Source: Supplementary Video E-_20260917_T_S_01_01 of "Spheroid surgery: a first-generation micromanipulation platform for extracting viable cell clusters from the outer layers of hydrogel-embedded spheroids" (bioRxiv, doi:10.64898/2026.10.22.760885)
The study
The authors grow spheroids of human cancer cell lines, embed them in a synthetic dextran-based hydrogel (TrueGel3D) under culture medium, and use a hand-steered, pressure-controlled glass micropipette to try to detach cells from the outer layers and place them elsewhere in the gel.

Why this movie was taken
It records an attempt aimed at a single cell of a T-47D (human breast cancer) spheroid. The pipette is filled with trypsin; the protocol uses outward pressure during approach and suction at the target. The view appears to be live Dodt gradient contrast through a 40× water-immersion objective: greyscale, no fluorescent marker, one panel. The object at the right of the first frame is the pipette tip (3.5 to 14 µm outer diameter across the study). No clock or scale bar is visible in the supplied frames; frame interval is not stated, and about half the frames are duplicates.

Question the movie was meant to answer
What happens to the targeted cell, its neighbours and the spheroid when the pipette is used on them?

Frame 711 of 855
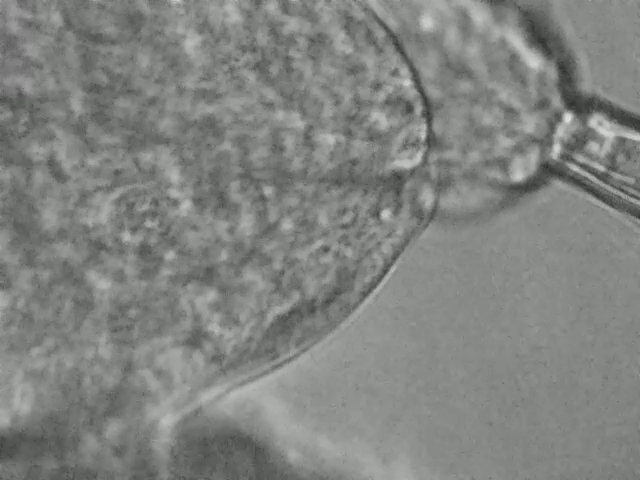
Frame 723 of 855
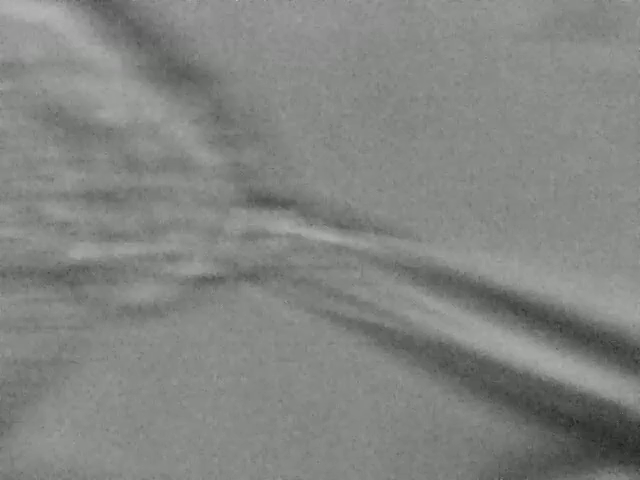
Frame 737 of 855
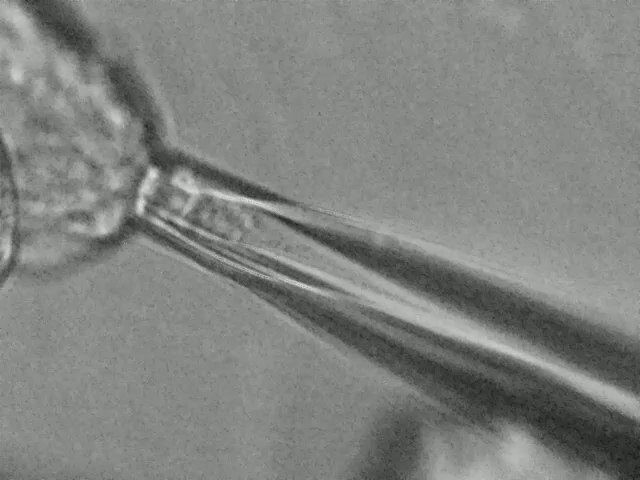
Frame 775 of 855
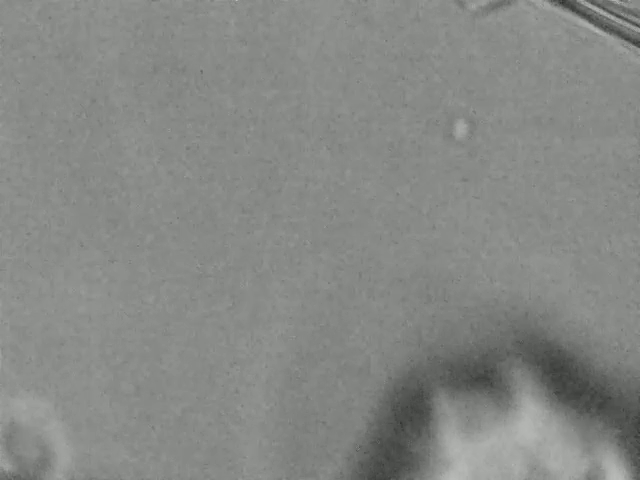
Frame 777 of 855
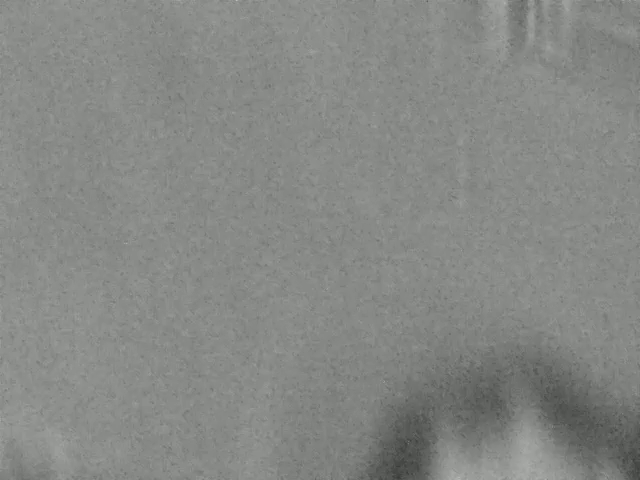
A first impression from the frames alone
The cone may be an outer cell layer peeling as a cap from a smooth-surfaced core. Seen: at 684, 708, 711 and 737 a sharp curved contour crosses the cone's base, with granular tissue on both sides and small pale beads near it. The contour was not evident at 635 and only partial at 659. Earlier, at 342 and 440-464, the shaft ran at a shallow angle under the surface, with a wedge or pale lens of tissue between shaft and outer edge. Inference: repeated shallow insertion may have separated outer layers from the core, so suction pulled a sheet instead of a cell. The alternative in my notes, a surface at another height, remains possible because focus changed.

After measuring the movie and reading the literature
Line across pulled tissue is probably overlapping outlines
In one pull on one tumour ball, a curved line seems to split the drawn-out tissue from the ball; it joins the ball's outer edge and shows no gap, so it is more likely two outlines overlapping at different heights than an outer layer peeling off, but no depth record exists to prove this.

When a pipette sucks on a compact T-47D spheroid and is drawn back, tissue follows as a cone. The first reader saw a curved line across its base and asked whether an outer layer was peeling from a core.

The decisive test, optical sections across the line, cannot be run: there is no z record, and height can only be judged from blur. All that follows rests on one pull in one spheroid.

The line is there. It is partial at 653-659, complete by 683-685 and still at the frame edge at 741, and survives averaging in 2 of 2 stacks. The beads are there too.

Peeling is not supported. In both stacks the line's lower end becomes the body's free edge against the gel, where the cone's lower edge meets it. At 655-659 the two outlines appear to cross, as transparent objects at different heights would. The line is narrower than the cone's edges in both stacks (3-8 px against 7.5-21 px), and the cone's fine texture fell from 0.54 to 0.34-0.38 as the line appeared. No clear gap opens along it.

Some measurements go the other way. Tissue on the two sides parts by 1.4-1.6 um between 685 and 711 in 3 of 3 rows, at or slightly above neighbouring strain; matches beside the line are weak. The cone's edges were already 7.5-17 px wide at 631-637, and the body's texture did not clearly rise. The pipette mouth looks fairly sharp throughout. Small slip, or a small height difference, therefore remains possible.

A similar picture appears in 1 of 4 other T-47D movies. Before its cone is drawn out, though with the pipette already in contact, a sharp inner outline and blurred outer rim coexist (2800-2908). During the pull, a rounded lobe keeps its outline inside the cone and stays when the tether breaks (2980-3232). The other three lacked a comparable cone.

The earlier wedge at 342 and 440-464 fits a defocused edge equally well and does not show separation.

Overlapping outlines are most likely (about 70%), a pre-existing cleft between lobes next (15%), peeling less likely (12%). Why the line came into view is inferred, not seen.

The paper does not report it in text, in any of its four figures or in Supplementary Note 1. It says that widefield optics do not resolve beneath the outermost layers. Five searches listed nothing similar, but no PMC paper was opened.

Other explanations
1. Outer layer peeling as a cap from a smooth core (about 12%). For: smooth line, tissue on both sides, earlier insertion under the rim, a small displacement step in 3 of 3 rows. Against: the line becomes the body's free outer surface on its lower side; no gap; different blur on the two sides. Not refuted: contacts across the line were never imaged.
2. Cleft between pre-existing lobes or fused parts (about 15%). For: a dark line runs inward from the notch in the contour; in S_260904 a rounded lobe already visible at 2872-2908 keeps its outline in the cone and stays after the tether breaks at 3232; spheroids form with uneven cell distribution. Against: the dark line may be the cone's edge seen through the body. It overlaps with the best explanation.
3. Suction crease (about 2%). Against: the line continues as a free outline.
4. Compression, duplicate or splice artefact (under 1%). The line persists over many separate frames and moves with the tissue.

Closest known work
Nearest paper opened: the source preprint 10.64898/2026.10.22.760885 (full text). Same: the movie set, compact smooth T-47D spheroids, suction extraction from outer layers. Different: it reports no line, cap or layer peeling. What is left as new is one unreported optical appearance, not a biological finding. No PMC paper was opened. Leads from search listings only: PMC10045894 (micropipette aspiration of spheroids on a chip, viscoelasticity; nothing on pull-off seen in its listing), PMC7387529 (spheroid structure and mechanics in fusion; no pipette pull in its listing), PMC12836854 (spheroids with labelled inner and outer layers; radiosensitivity). Five searches listed no paper on layer peeling under a pipette; since none was read, absence from the literature is not established.

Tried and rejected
- Patch matching for slip: small step only, with weak body-side matches. The 635-647 pair gives a smooth gradient, but at another focus and with no line visible, so it is not a matched control. The method was not shown to detect a known slip, so it cannot exclude one.
- Following the body template from 659 to 685 and through 725-745: correlations of 0.43-0.62, too low; onset could not be tied to strain or to focus by tracking.
- Looking for the aftermath in the second attempt on the same specimen: smooth rim with one round cell and no loose cap in sampled frames, but the extraction site is not identified.
- S_260904 at 4195-4303 looked like a cap with a sharp base, but it is a rounded unit that already protruded and came off whole.
- No untouched, through-focus T-47D control was found; the pre-cone frames in S_260904 already have the pipette in contact.

